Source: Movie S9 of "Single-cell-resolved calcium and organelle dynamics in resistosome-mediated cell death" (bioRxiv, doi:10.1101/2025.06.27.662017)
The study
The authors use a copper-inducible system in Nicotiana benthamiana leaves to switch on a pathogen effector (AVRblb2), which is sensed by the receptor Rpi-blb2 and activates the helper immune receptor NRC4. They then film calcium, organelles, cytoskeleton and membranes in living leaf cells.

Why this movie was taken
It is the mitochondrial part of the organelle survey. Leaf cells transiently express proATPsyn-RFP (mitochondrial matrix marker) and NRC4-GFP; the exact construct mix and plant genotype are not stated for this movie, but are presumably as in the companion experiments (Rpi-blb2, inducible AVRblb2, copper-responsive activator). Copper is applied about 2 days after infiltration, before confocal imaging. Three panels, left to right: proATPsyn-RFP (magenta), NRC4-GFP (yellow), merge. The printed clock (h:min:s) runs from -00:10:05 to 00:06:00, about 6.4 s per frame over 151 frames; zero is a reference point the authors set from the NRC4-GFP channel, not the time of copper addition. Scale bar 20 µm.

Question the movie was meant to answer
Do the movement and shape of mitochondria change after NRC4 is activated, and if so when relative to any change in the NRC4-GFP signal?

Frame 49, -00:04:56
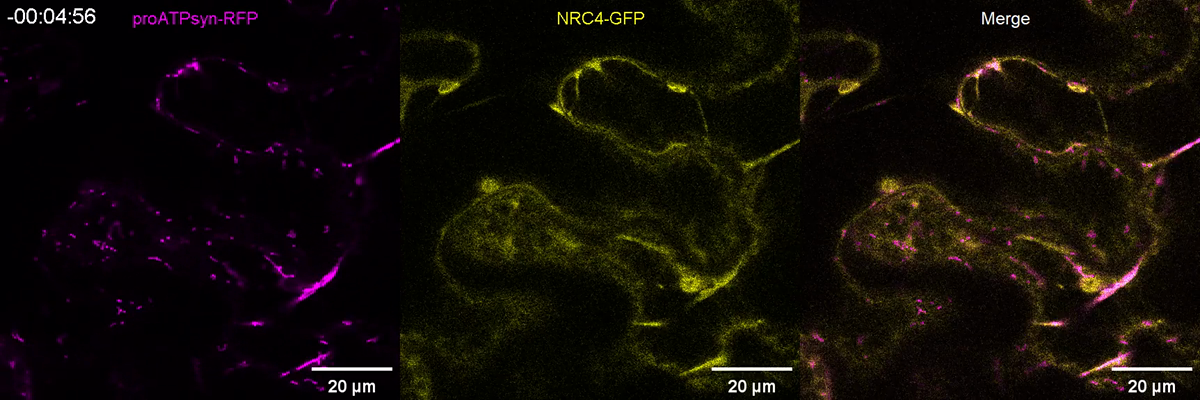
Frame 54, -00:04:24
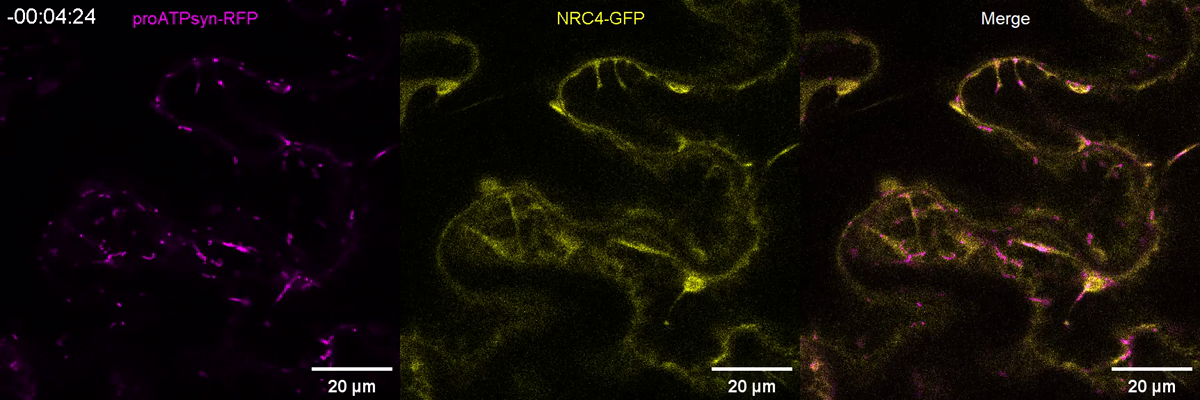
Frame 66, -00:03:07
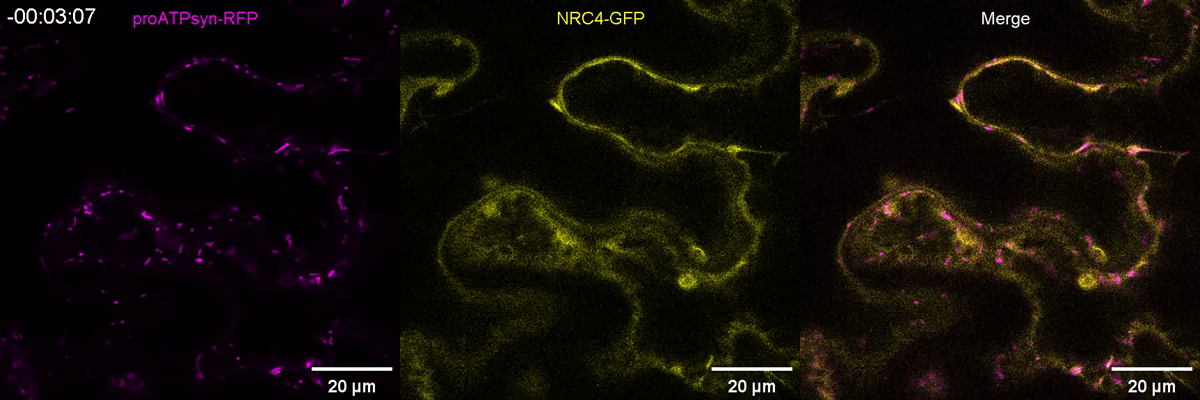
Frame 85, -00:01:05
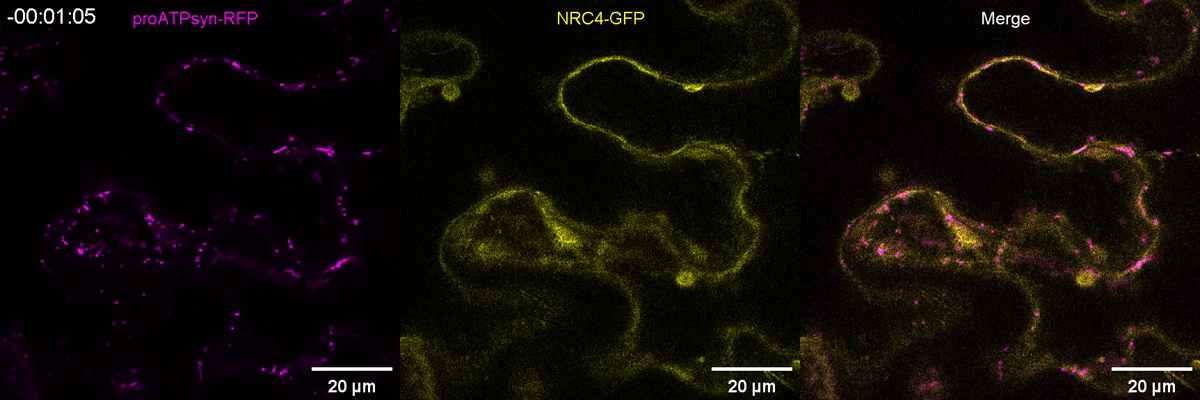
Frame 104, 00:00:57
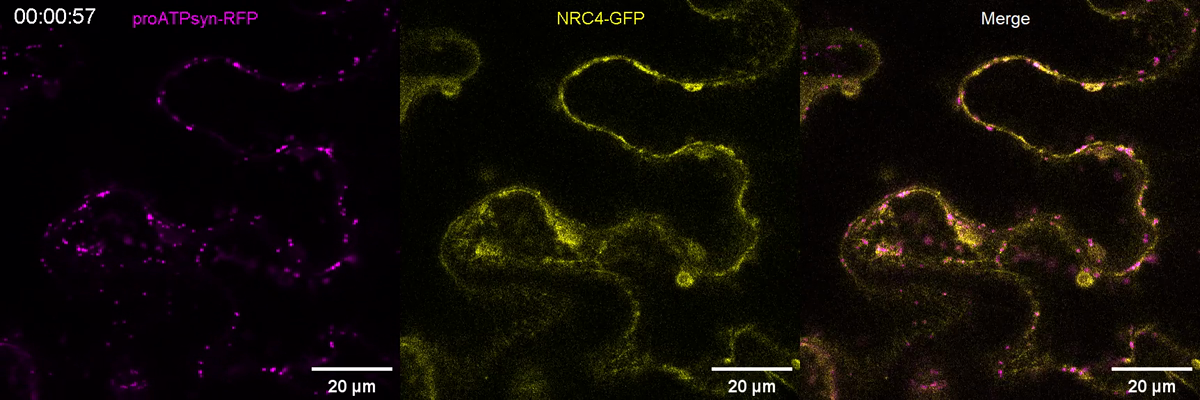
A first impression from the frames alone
NRC4-filled droplets pinch off the round body like a pearling thread and drift after arrest. Seen: around -1:50 a short chain of NRC4-filled droplets extends from the round body. They are separate from it soon after, lie near the opposite wall by -1:24, and are gone by -1:05, while mitochondria stay still. Inference: a cytoplasmic thread wrapped in tonoplast that has lost its actin core could break into beads under membrane tension. That would be a physical readout of cytoskeletal loss and would leave tonoplast-wrapped cytoplasm inside the vacuole.

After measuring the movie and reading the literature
Cytoplasmic strands bead up after motion stops
In one leaf cell, just after mitochondria stop moving and about two minutes before receptor clusters appear, a short chain of cytoplasm-like droplets appears at a round body, separates and moves to the wall; the paper already reports vacuole-crossing strands blebbing and fragmenting at this stage.

What cannot be tested comes first: Movie S9 has no tonoplast or actin marker and one optical plane, and no movie opened has actin and tonoplast in the same cell. The cause of the beads, their membrane and their connection out of plane are therefore inference.

The large vacuole of a leaf epidermal cell is crossed by thin strands of cytoplasm sleeved in vacuolar membrane (established knowledge; PMC4411111, a check, says actin disruption dismantles them). In one cell of Movie S9, one chain of NRC4-GFP droplets appears. Nothing is there at frame 76; a bud sits on the round body at frame 77 (about -1:56), a broken chain reaches leftwards at frame 78, it is separate at frame 79, sits beside the wall in frames 80-84, and is gone at frame 85. Bead GFP equals the round body and no labelled mitochondria are inside: parcels of cytoplasm are the simplest reading. Mitochondria had stopped about 45 s earlier.

Several results cut against the first reading. Bead area jumps between frames, so movement in depth may explain both the sudden birth and the loss. No thread precedes it in this plane. The movement is fast then slow, as recoil would give, although the late steps also suit tumbling. The other post-arrest thread mostly retracts. A drifting terminal bead existed before arrest.

By eye the event repeats in 2 of 5 movies: tonoplast-positive lumen beads from about -2 min in S17 and beaded strands in S19. An automated count in S17 rose from 2 to 8 near -1:17, but earlier strands scored up to 13, so it does not prove the point. The other three movies are uninformative or not strict controls.

The paper reports this: strands bulge into blebs roughly two minutes before puncta, fragment and vanish (Fig. 6G). The S9 and S17 droplets are unmentioned further examples.

Did the strand lose its actin core? The text puts actin loss 0.5-1 min before puncta, and the single trace in Fig. 5B falls mostly after zero, later than beading; Movie S11 has bundles at -1:43. That is cortical actin in another cell, so it weakens but does not exclude the idea. Tension-driven pearling stays untested with so few beads. The finding is real and already in the source; only the order of strand failure and actin loss is left open.

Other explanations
1. Snapped strand recoiling or retracting rather than pearling (about 35%, overlaps with the above). For: fast-then-slow steps, lower-right thread shortens. Against: discrete beads in frames 78-79. Later steps also fit free tumbling. 2. Chain moving through the focal plane, not born from the body (about 25%, also overlaps). For: area jumps, no precursor. Against: contact at frame 77, bridging beads at frame 78. 3. Pre-existing organelles or tonoplast bulbs (about 12%). For: no tonoplast marker; ring-like body at lower right. Against: cytosol-level GFP, no mitochondrial label, absent before frame 77. 4. NRC4 resistosome puncta (under 5%): two minutes before the authors' zero. 5. Imaging artefact (under 3%): eight consecutive non-duplicated frames.

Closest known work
Nearest: the source preprint 10.1101/2025.06.27.662017 (opened): same system, same timing, strand blebbing and fragmentation with a tonoplast marker. Left as new: only a further example in another cell plus rough motion of the detached pieces. PMC4411111 (opened at passages): cites actin disruption dismantling transvacuolar strands and proposes bulbs and strands are related; no beading in immune death. PMC3466136 (opened at passages): lace plant programmed cell death, more strands, organelle aggregates in Brownian motion in the vacuole; no strand beading in those passages. PMC11706780 (search abstract only, not opened): membrane-mechanical pearling of axons.

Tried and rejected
Tests needed but impossible with these data: tonoplast and actin in the same cell, z-stack, latrunculin alone, spacing versus thread diameter. First ROI missed the beads and the first body segmentation returned nothing, redone. The a check crop cut off the beads and was not used. The lumen detector below the body fires on strands/beads in many frames up to 59 and never above 60 later, so it detects visible cases. The S17 bead count was not specific because strand sections also score; kept only as visual evidence. S11 and S14: cortical planes, no reading.

